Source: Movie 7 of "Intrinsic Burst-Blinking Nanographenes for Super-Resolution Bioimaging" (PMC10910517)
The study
The authors synthesise nanographene dyes (large polycyclic aromatic hydrocarbons) carrying hydrophilic side chains and test them as labels for single-molecule localization microscopy (SMLM). SMLM builds an image by localizing individual dye molecules that switch between fluorescent and dark states over many frames.

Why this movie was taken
It belongs to a series in which amyloid fibrils are imaged in air and in aqueous solutions from pH 1 to pH 13; this one is the pH 11 solution. The sample is fibrils of the peptide Aβ1–42, with no cells present, labelled with the dye DBOV-OTEG by physisorption. Single greyscale panel; bright signal is DBOV-OTEG fluorescence. These appear to be camera frames rather than the reconstructed image. The paper gives 50 ms exposures for this experiment, and the printed clock runs from 0.000 to 5.000 (label reads "set", presumably seconds) over 101 frames. Scale bar 2 µm.

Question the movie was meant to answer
How does the fluorescence of dye-labelled amyloid fibrils behave over time in a pH 11 solution, and where in the field does signal appear?

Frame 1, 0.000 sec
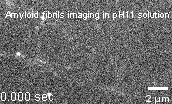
The specimen is a protein assembly: Aβ1–42 peptides stacked into cross-β fibrils, typically about 10 nm wide and up to micrometres long, held by backbone hydrogen bonds and packed hydrophobic side chains. DBOV-OTEG has no covalent link to them; its flat aromatic core probably adsorbs to hydrophobic or aromatic patches while its glycol chains face the water. Related nanographenes are known to blink without special buffers, so a fibril should be traced over time by scattered molecules taking turns to emit. At pH 11 the peptide should be strongly negative, with tyrosine and lysine largely deprotonated, which could loosen fibrils or shift dye binding. The dye core has no obvious group to titrate, so the test is whether label and blinking both survive.

At the start, most of the dye is dark or absent. One compact, diffraction-limited emitter dominates the left side, a weaker pair lies a little over 2 µm away with faint haze around it, and a few others sit near the top and bottom edges. Each could be one molecule or a small cluster. The haze may be fibril carrying dim dye, but no continuous filament is resolved, and the empty areas could hold unlabelled or dark fibril.

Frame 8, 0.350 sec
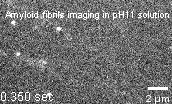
Individual DBOV-OTEG molecules, or very small clusters, are switching on and off at fixed sites, so at pH 11 the dye still fluoresces and blinks. An emitter near the right edge comes on by 0.050 s and is gone by 0.200 s. Another at upper left reaches full brightness by 0.100 s and stays lit, a third appears abruptly at 0.350 s to its right, and the one at the top goes dark in that same frame. The original left-hand emitter stays on with fluctuating brightness.

Bright periods therefore range from roughly 0.1 s to beyond this interval. The lit spots do not wander, which fits dye held on an anchored surface, probably fibril. Return from a dark state would explain the switching, but dye landing and leaving, or bleaching, could look the same.

The earlier "pair" is better read as a flickering diffuse patch, perhaps several dim dyes or out-of-focus fibril. Faint signal trailing from the left and newest emitters hints at fibril paths, still unresolved.

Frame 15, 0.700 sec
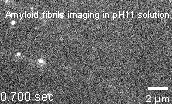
DBOV-OTEG keeps blinking at pH 11, and one new burst arises inside the diffuse patch. The patch flickers dimly until 0.600 s, then a compact emitter switches on within it by 0.650 s and is still lit at 0.700 s. This supports reading the patch as a site holding several adsorbed dyes, one or a few of which have probably left a dark state; fresh dye landing there would look similar.

The emitter that appeared at 0.350 s is gone by 0.400 s, so bright periods can be as short as about one exposure, shorter than I estimated. The upper-left and left-hand emitters remain lit. A site at the bottom edge dims and brightens again, favouring reversible switching or rebinding over simple bleaching, though the printed clock partly covers it.

A brief emitter at the left edge around 0.500 s, the left-hand emitter and the patch lie roughly in a row, with faint signal between the last two. They may share a fibril. The other faint trail weakens to less than half after its dye switches off, but averaged over these exposures it is still there, so it too may be dimly labelled fibril rather than noise.

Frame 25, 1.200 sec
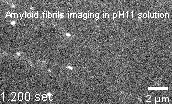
Dyes along what is probably one fibril are now taking turns to emit. A new emitter switches on by 0.800 s and stays lit to 1.200 s, extending the row through the left-edge site, the left-hand emitter and the patch to roughly 7 µm. As the patch's burst fades, between 0.950 and 1.050 s, a faint band remains between it and the left-hand emitter. This strengthens the shared-fibril reading, since unrelated dye on bare glass would have no reason to line up. One long fibril, a thin bundle or several end to end would look alike here.

The patch's burst lasted about 0.3 s and changed shape, gaining a side lobe at 0.850 s, so more than one dye probably contributed. The bottom-edge site goes dark and is lit again by 1.050 s, another sign of reversible switching or rebinding.

By 1.200 s another emitter has appeared well above the row, perhaps on a separate fibril. The upper-left dye has stayed on throughout, so bright periods can exceed one second.

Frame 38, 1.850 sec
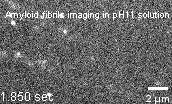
DBOV-OTEG dyes now outline what is probably a second fibril. The emitter well above the row is dark by 1.250 s, and at 1.850 s a dye lights about 0.4 µm from that site, far enough to be a different molecule. The short-lived dye of 0.350 s lies on the same diagonal, so three separate molecules within about 1.1 µm have now marked it. They sit on a faint diagonal streak too weak to follow surely in every exposure; averaged over the frames so far it becomes a continuous thin line, which scattered dye on glass would not produce. A weak spot seen at 1.750 and 1.850 s lies about 1 µm to one side of that line, so it is more likely separate dye.

On the first row, the far emitter is off by 1.300 s, and only a dim signal reappears there at 1.450 and 1.500 s. A spot about 0.6 µm from the left-hand dye, toward the patch, lights at 1.550 s. The patch re-emits repeatedly: elongated at 1.300 s, dimmer at 1.400 s, compact from 1.500 to 1.750 s, then diffuse. Several dyes probably cycle there, by dark-state recovery or by exchange with solution. The left-hand dye dips and recovers, while the upper-left one stays lit, so at pH 11 neither label nor blinking has collapsed.

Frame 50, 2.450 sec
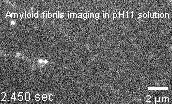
Two DBOV-OTEG molecules, or tiny clusters, have now resolved within the patch. It stays diffuse until 2.050 s, one compact emitter is lit by 2.150 s, a second appears beside it by 2.350 s, and both are bright at 2.450 s, about 0.5 µm apart. This directly supports several independently switching dyes there, along the row's direction.

On the same row, the left-edge site relights by 1.950 s, and at 2.250 s a second spot shows about 0.5 µm from the left-hand emitter, toward the patch, where one also lit at 1.550 s. The left-hand dye has dimmed by 2.450 s. The bottom-edge site goes dark at 2.000 s and flashes for a single exposure at 2.200 s, so it still switches.

The second fibril is better supported: its 1.850 s dye is dark by 1.900 s, yet dim signal remains along the line, and at 2.250 s its far half brightens, giving a streak roughly 3 µm long, followed by a compact spot on that half at 2.300 s. Several dim dyes spread along a fixed fibril explain steady faint signal better than one dye sliding along it. The upper-left emitter, lit for over 2.3 s, may be a cluster rather than one dye, and no filament is apparent beneath it.

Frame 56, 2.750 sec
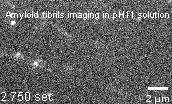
DBOV-OTEG dyes in the patch take turns again, now revealing a third position. Of the resolved pair, the dye nearer the left-hand emitter goes dark by 2.500 s; its neighbour stays bright through 2.650 s and is off by 2.700 s, leaving only diffuse glow. By 2.750 s another dye is lit about 1 µm from that neighbour, probably a different molecule recovering from a dark state or newly adsorbed.

This dye sits about 0.3 µm off the line of the pair, but lines up with the left-hand emitter, the streak running from it at 2.550 s, and a faint spot beyond the patch. My single-fibril reading is therefore too simple. Averaged over all exposures so far, the faint signal forks around the patch: one arm runs through the pair to the far site and the other through the faint spot, and the arms are about 1 µm apart beyond the patch. Two crossing fibrils or a bundle splitting apart would both fit.

Faint signal also returns at the row's far site from 2.700 s, and the diagonal line of the probable second fibril is brighter than usual at 2.750 s, so fibril-like paths persist at pH 11. The upper-left emitter remains lit.

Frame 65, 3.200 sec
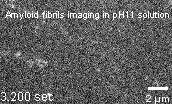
Most bright DBOV-OTEG dyes have now gone dark, leaving one of the dimmest moments so far. The upper-left emitter, lit since 0.100 s, is still bright at 2.850 s but absent at 2.900 s and afterward. That abrupt loss favours one long-lived dye over the cluster I suggested, though it could have bleached, entered a long dark state or desorbed. It lies on none of the lines seen in averaged frames, so it may have been stuck to the support rather than to fibril.

The patch's third dye gives the best switching evidence yet: it is dark at 2.800 and 2.850 s, lit from 2.900 to 3.000 s, and dark again by 3.050 s, each time at the same place. One adsorbed molecule cycling through a dark state explains this most simply; rebinding to a preferred site remains possible.

The row's far site flashes at 2.800 s. A weak spot almost 3 µm beyond it, at 3.050 and 3.200 s, has no fibril signal leading to it and may be isolated dye. By 3.200 s the left-hand emitter has dimmed and the patch is a diffuse band, so some label still fluoresces at pH 11.

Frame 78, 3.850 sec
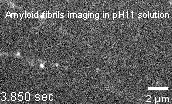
DBOV-OTEG recovers from the dim moment at 3.200 s, so that lull was probably chance overlap of dark periods rather than general bleaching or stripping of label at pH 11. The fibril lines keep their averaged brightness through it, even though the diffuse background has been falling slowly since the start. The left-hand dye brightens by 3.300 s and stays lit. In the patch, the third dye's site lights at 3.650 s, then a brighter emitter about 0.7 µm away takes over from 3.700 s and is still lit at 3.850 s, probably a different adsorbed dye.

A site about 1.5 µm beyond it, on the arm leading to the far site, is lit at 3.350 and 3.400 s, dims from 3.450 s, flashes weakly at 3.700 s and is lit in the same place at 3.850 s. The bottom-edge site also dims and relights, clearly at 3.400 and 3.700 s. Dark-state cycling fits both; rebinding to a preferred spot remains possible.

The weak distant spot recurs, and another dye lights about 2 µm further on from 3.500 to 3.650 s. No faint line joins either to the row even when frames are averaged, so they probably report dye off the main fibrils, and the row itself is still traced only to about 7 µm by its bright dyes.

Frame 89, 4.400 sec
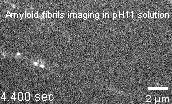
Two DBOV-OTEG molecules, or tiny clusters, in the patch are switching independently. The one farther from the left-hand dye is lit until 3.900 s and its neighbour, about 0.7 µm closer, from 3.950 to 4.050 s; the farther site then returns, weakly at 4.100 s and clearly from 4.150 s. Both shine together at 4.400 s, so the alternation is unlikely to be one dye hopping along the fibril. Each re-emits in place, as expected for adsorbed molecules recovering from a dark state, though rebinding at preferred spots still fits.

Diffuse emission bridges the patch toward the persistently lit left-hand dye, clear at 4.300 s, again suggesting dimly labelled fibril between them. The left-edge site flares at 3.950 s and fades. The site on the arm toward the far dye peaks at 3.900 s and then fades, while sites farther out largely go dark.

Toward the lower right, a diagonal line about 3 µm long, faintly present since the first frames, is at its brightest here. It keeps one position, so it is probably another labelled fibril segment, perhaps a continuation of the forked fibril; the connection is too faint to be sure. After more than 4 s at pH 11, labelled sites remain active without visible drift.

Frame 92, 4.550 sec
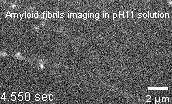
The two resolved DBOV-OTEG emitters in the patch switch separately again. Both stay lit through 4.500 s, then the one nearer the left-hand dye disappears within a single exposure while its neighbour keeps shining at 4.550 s. Such a sharp loss suits a single molecule entering a dark state, though bleaching or desorption cannot be excluded yet. It also argues against a general effect of pH 11, which should affect both neighbours. A weak lobe about 0.4 µm to the survivor's side falls where one of the pair lit at 2.450 s, so a dye on the other arm of the fork may be emitting dimly.

The left-hand dye dims at 4.500 s and recovers by 4.550 s, with a diffuse tail reaching toward the patch. The stretch between them was brighter than usual at 4.450 s, so several dim dyes probably label the same fibril there. Above the row, two weak spots about 0.8 µm apart are visible at 4.550 s. The lower-right line is hard to pick out by eye in this exposure, yet its summed signal is no lower than its usual level, so that segment has not lost its label.

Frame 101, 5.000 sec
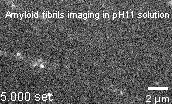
The dye that vanished from the patch at 4.550 s was probably only in a dark state: DBOV-OTEG lights again at that site for one exposure at 4.650 s, is dark at 4.700 and 4.750 s, returns at full brightness at 4.800 s, dims at 4.850 s, is nearly gone at 4.900 s and is back weakly from 4.950 s. Repeated relighting within 0.1 µm of the same point argues against permanent bleaching there, although replacement by fresh dye could look the same. Its neighbour, roughly 0.7 µm away, stays lit throughout, so the two still switch independently.

Faint emission bridges the patch and the left-hand dye, clearest at 4.700 s, supporting a shared fibril path. Weak diagonal signal on the probable second fibril fluctuates, strong at 4.700 s and lower by 5.000 s. The bottom-edge site re-emits from 4.850 s, and a compact spot lights on the lower-right line at 5.000 s.

After five seconds at pH 11, adsorbed dye still fluoresces and blinks at fixed, sparse sites, many of them aligned. Single frames do not resolve continuous filaments, but averaging all of them does: a forked line through the left-hand dye and patch, a diagonal above it and a segment toward the lower right, in the same places early and late. The labelled fibrils therefore remain in place.

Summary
Aβ1–42 peptides stack into cross-β fibrils, and DBOV-OTEG adsorbs to them without a covalent bond, probably through its flat aromatic core. At any moment most dyes are dark or absent, so a few emitters mark the sample in turn. At pH 11 this switching continued throughout. An upper-left emitter stayed on from 0.100 to 2.850 s, then vanished abruptly, while others lasted about one exposure. The left-hand site fluctuated but was still lit at 5.000 s. The left-edge site, left-hand dye, patch and a far site (0.800–1.200 s) formed a row of about 7 µm. A diagonal above it carried three brief dyes (0.350, 1.200, 1.850 s). Averaging frames turns these sites into thin continuous lines: the row, which forks around the patch into arms about 1 µm apart, the diagonal, and a segment about 3 µm long toward the lower right. Their dim signal lasts from first to last quarter. Within the patch, neighbouring dyes resolved by 2.450 s and later switched independently. A lull near 3.200 s reversed by 3.850 s.

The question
The movie answers most of this. Dye still fluoresces and blinks at pH 11 for five seconds: sites go dark and relight in place (patch, 2.750–3.050 and 4.500–4.800 s; bottom edge, 0.700–1.000 and 4.850 s), without visible drift. Bright events are concentrated in the left half. No single frame resolves a filament, but the time average does, so much of the signal follows fibrils. Some does not: the upper-left dye and weak spots at 3.550 s lie on no averaged line. Diffuse background falls by about a fifth, yet the dim signal on the second-fibril and lower-right lines does not fall with it, so there is no sign of general label loss from the fibrils. Companion movies in air and at pH 7, 9 and 13 also average to dotted lines, so pH 11 is not exceptional; different fields prevent a quantitative comparison. Parent DBOV on polystyrene, unlike its nitrogen-doped analogue, showed no marked pH dependence of active emitters (PMC8283754). Dark-state recovery cannot be separated from dye rebinding, and no fibril-free control tests specificity.

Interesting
First, the patch hosts at least four emitting positions within about 1 µm and relights repeatedly, where two lines meet. It is probably a fibril crossing or a bundle that splits, which would hold more dye. I am fairly sure of the fork, less of its structure. Atomic force microscopy of the same field, aligned with reconstructed localizations, would test this.

Second, bright periods range from about 50 ms to 2.8 s, and the cleanest long one is off the resolved fibrils. Dyes on fibril and on the support may sit in different environments, or clusters may be mixed with single molecules. Confidence is moderate, since events are few. DBOV in other settings has a recoverable off state (PMC11794581), while Nile blue lights amyloid by transient binding (PMC12723734); varying laser power and washing out free dye would separate photoswitching from exchange.

Third, dim signal along the fibrils persists beneath the flashes, with only modest fluctuation. Many dim, out-of-focus or very rapidly blinking dyes could give it. A single dye sliding along the fibril would not give steady signal in every quarter of the movie. Confidence is moderate at this noise level. Exposures of a few milliseconds and an unlabelled fibril control would distinguish dye from scattered or intrinsic light.

